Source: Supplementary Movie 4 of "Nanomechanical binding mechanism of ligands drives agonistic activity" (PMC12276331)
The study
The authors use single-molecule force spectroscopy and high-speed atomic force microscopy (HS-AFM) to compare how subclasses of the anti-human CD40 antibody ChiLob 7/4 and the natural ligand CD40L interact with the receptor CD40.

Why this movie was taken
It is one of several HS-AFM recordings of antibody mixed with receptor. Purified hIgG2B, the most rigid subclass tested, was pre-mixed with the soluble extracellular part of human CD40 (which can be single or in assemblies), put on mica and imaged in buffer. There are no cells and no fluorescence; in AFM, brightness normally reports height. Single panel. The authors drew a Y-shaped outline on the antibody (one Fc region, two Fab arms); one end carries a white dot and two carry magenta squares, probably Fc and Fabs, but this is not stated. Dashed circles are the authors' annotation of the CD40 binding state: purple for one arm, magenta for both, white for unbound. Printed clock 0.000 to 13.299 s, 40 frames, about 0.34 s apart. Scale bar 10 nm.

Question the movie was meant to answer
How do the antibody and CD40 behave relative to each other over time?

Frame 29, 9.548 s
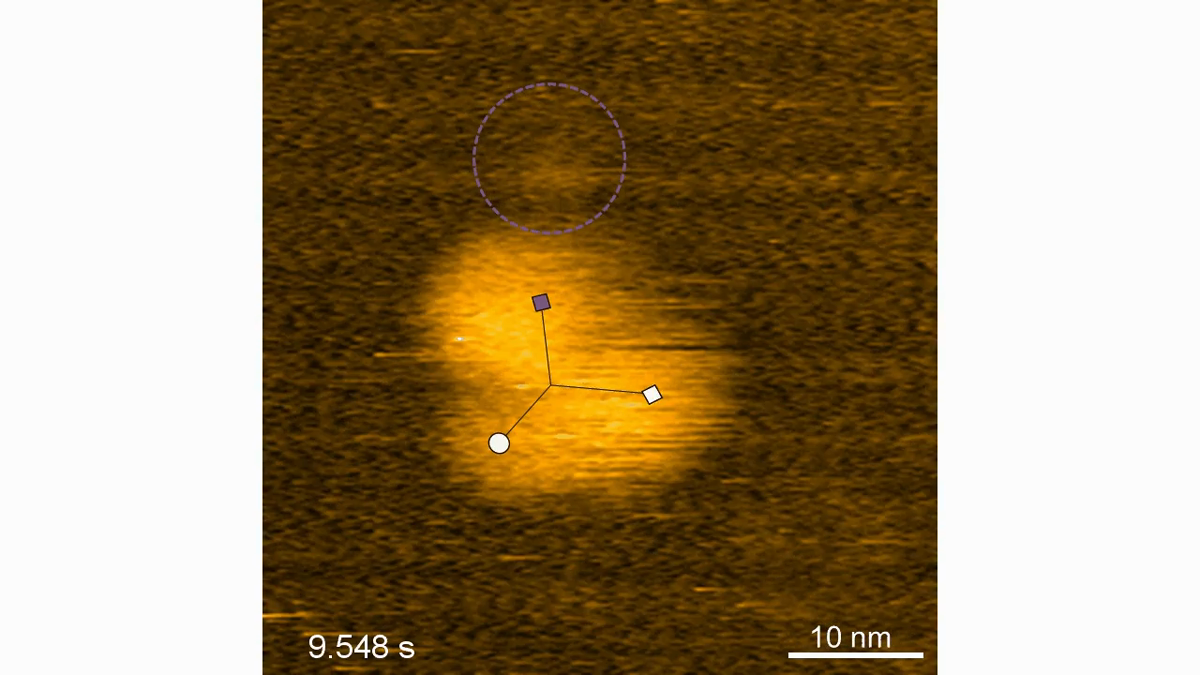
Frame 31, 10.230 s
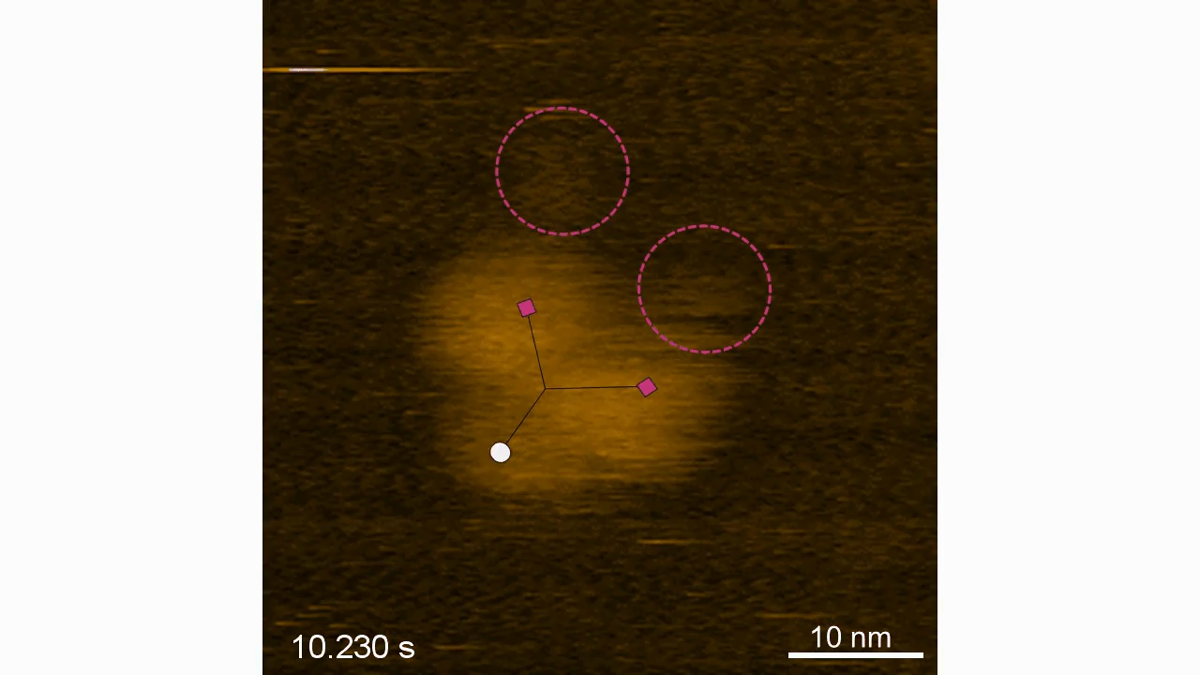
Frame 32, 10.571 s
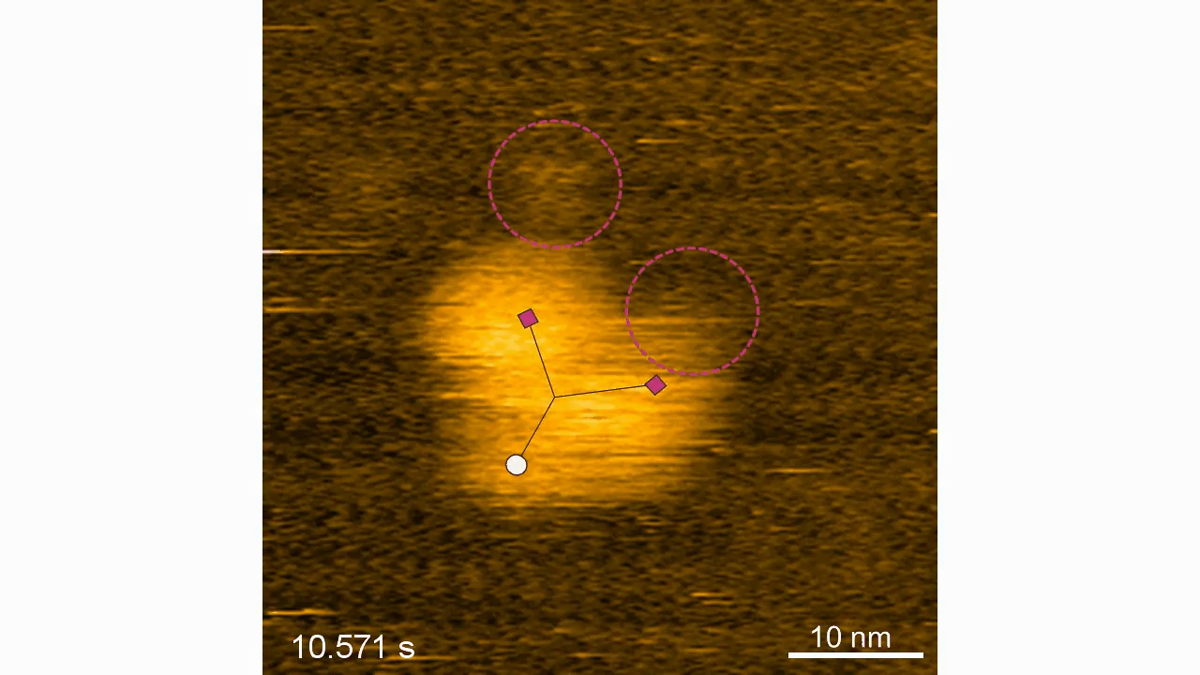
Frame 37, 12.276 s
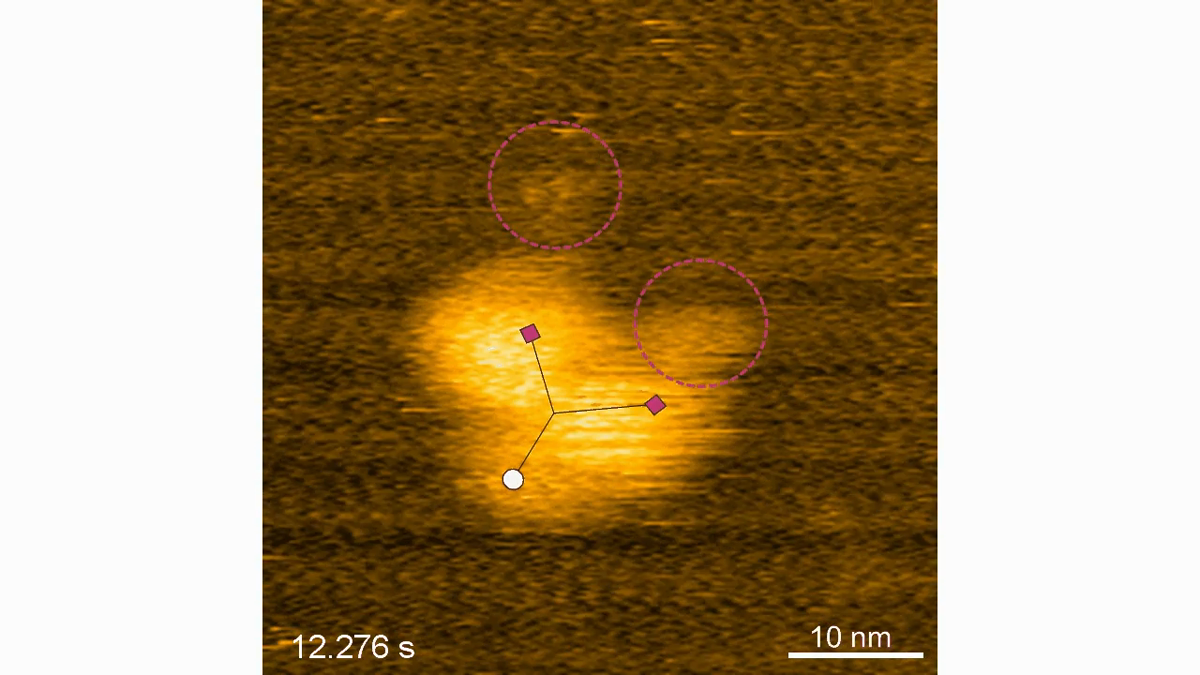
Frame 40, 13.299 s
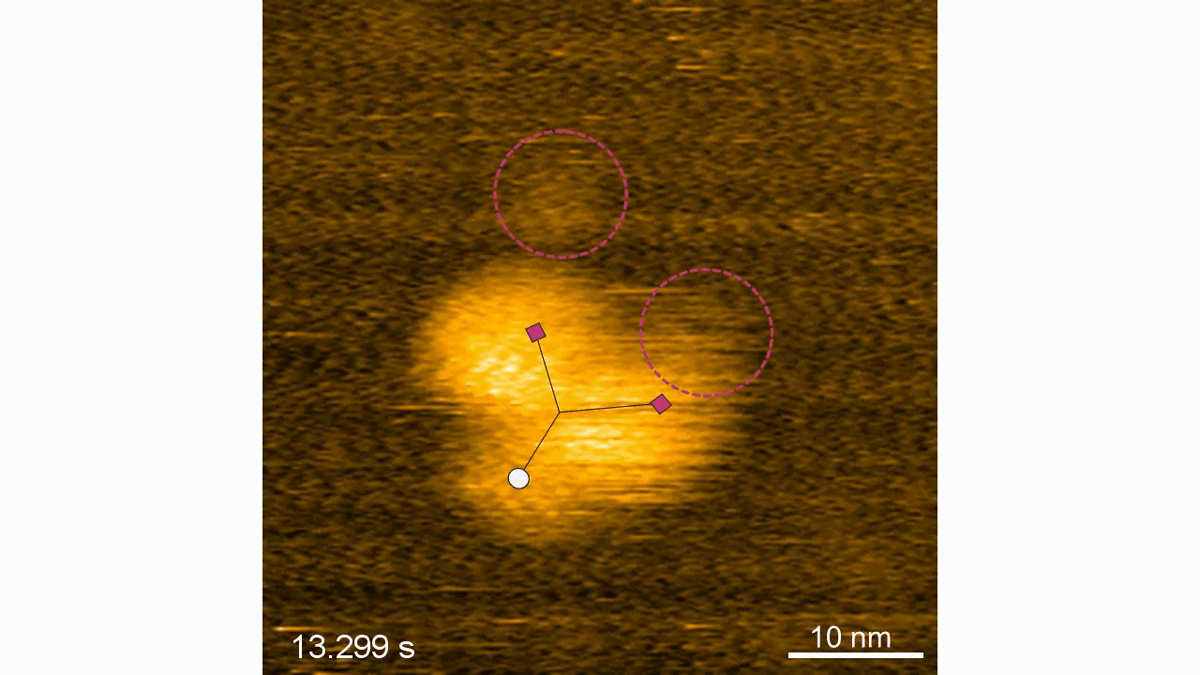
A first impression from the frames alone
Low material beside the second Fab moves with the swing, lags the antibody's return, then goes back to its old place. Frames: at 11.253 s the antibody turns by about 19° and low material lies nearer the first Fab. At 11.594 s the drawn Y has turned back, but the material is still in the cleft, touching both arms. By 11.935-12.276 s it is again on the outer side, near where it was at 10.912 s. Inference: following with a lag fits a receptor on a flexible attachment better than a rigid part of the antibody or a mica-fixed particle. The contact with both arms also allows a brief bridge or handover while the first Fab is scored empty. This is the most informative attachment test in the movie, though it is a single event.

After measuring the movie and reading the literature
Low lump briefly moves between two antibody arms
In one event in one recording, a low lump beside an antibody arm, scored by the authors as bound CD40, was lost from its place and low material appeared about 8 nanometres away between the two arms for one clear and one weak frame, while the antibody was hopping between two poses.

The mechanism cannot be settled here: there is no antibody-only movie, no raw scan lines, and only one event. What can be checked is whether the low lump beside the second antibody arm, scored by the authors as bound CD40, moved.

It very probably did, in one clear frame. With symbols masked, gain normalised and frames aligned on a faint, smoothly drifting blob, outer height over frames 33-37 is 0.34, 0.02, 0.03, 0.25, 0.39 and cleft height 0.15, 0.32, 0.60, 0.14, 0.08. Frame 35 stands out for every patch choice (z 4.0-6.4); frame 34 does not (z 1.3-3.2). A second test with another alignment also finds frame 35, with loss and gain 8.1 nm apart. The antibody is turned 16.7 degrees in frame 34 and back within 1.4 degrees in frame 35, while cleft material remains. A particle fixed to mica or rigid with the antibody would be elsewhere. In 5 of 5 earlier frames with a similar swing but no outer lump, the cleft is empty, although the molecule then had a different shape.

Loose attachment is only partly supported, and the lag is not established. In frame 36 the antibody is swung again over part of the scan while outer material is present, so only one of two swings goes with a shift. The cleft gains 3.6 times the volume lost outside, so antibody may contribute to it. Rim changes of similar size occur in Movies 3, 5 and 6; those viewed look like pose changes, scan distortion or a sideways shift, none between the arms. My earlier angle comparison missed the main event when run blind, so I withdraw it. In the CD40-only movie two monomers about 9 nm apart merge within about 0.6 s without any antibody, so nanometre-scale motion needs no Fab tether. Tip forces may also move bound molecules; HS-AFM tips disrupt even biotin-streptavidin.

The authors moved and recoloured their circle in these frames, so the change was noted. Fig. 2e-f, the supplementary text and the passages read show arm motion and bivalent stills but no cleft intermediate. The nearest opened paper shows one IgG switching from monovalent to bivalent on anchored epitopes. What remains new is low material, identity inferred, changing place between arms once. A handover is possible but unlikely (about 5%).

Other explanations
1. Antibody hinge or Fab-tip rearrangement seen as low material, about 30%. For: gained volume is 3.6 times the loss; the top of the upper lobe is cut in frame 35; the lump first appears in frames 28-30 as the lower-left lobe sinks. Against: core otherwise back to reference in frame 35; 5 of 5 earlier swings leave the cleft empty.
2. Scan-line mixing or feedback artefact alone, about 12%. For: frame 34 streaks, row breaks in 35-36; scan distortion gives equally large rim gains in Movie 5. Against: frame 35 cleft is steady row to row. Tip forces on a real motion stay possible under any reading; not tested.
3. Different particles at the two sites, about 8%. Identity cannot be followed.
4. Same particle fixed rigidly to mica or to the antibody: does not fit frame 35; residual covered by 2 and 3.
5. Within the best explanation: free or mica-tethered CD40 hopping without any Fab bond. Supported by Movie 1 motion and Ni-treated mica; cannot be separated from Fab tethering.
6. Within the best explanation: specific bridge or handover, about 5%. Contact is not binding.

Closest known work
Nearest opened: PMC7305102, HS-AFM of IgG on DNA-origami epitopes: wandering, monovalent then bivalent binding, arm and Fc wagging. Same: arm motion and valency change of one IgG. Differs: epitopes are anchored. Left as new: low material (antigen identity inferred) changing place between arms, seen once.
PMC7496922 (opened): HS-AFM tip disrupts biotin-streptavidin, more for monodentate binding; relevant to tip effects.
PMC6697678 (opened): HS-AFM of IgG visiting Fc receptor for about 1 s; Fc side.
PMC12276331, the source paper (opened): Fab movement with binding and CD40 self-assembly motion on mica.
PMC4788199 (opening only): flexible IgG explores with its second arm. Preiner 2014 seen only as a citation; not read.

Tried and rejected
- Drawn overlays, field drift, display gain as the cause: masked, registered, normalised; frame 35 survives 9 patch choices and a second registration.
- Rigid with antibody, or fixed on mica: neither fits frame 35.
- Swing alone fills the cleft: 0 of 5 earlier left-down frames, with the shape caveat.
- Angle-jump comparison with other movies: withdrawn, because in automatic mode it misses the main event; it sees it (about 20 deg) only when pointed at the right sector.
- Rim gain as a rare signature: rejected; similar gains occur in Movies 3, 5, 6 and at pose changes in the main movie.
- Total volume: no clear arrival or loss; scatter too large.
- CD40-only motion: went against needing an antibody tether.
- First rigid fit gave no output, redone coarser.
Not testable: antibody alone, trace/retrace, scan direction.

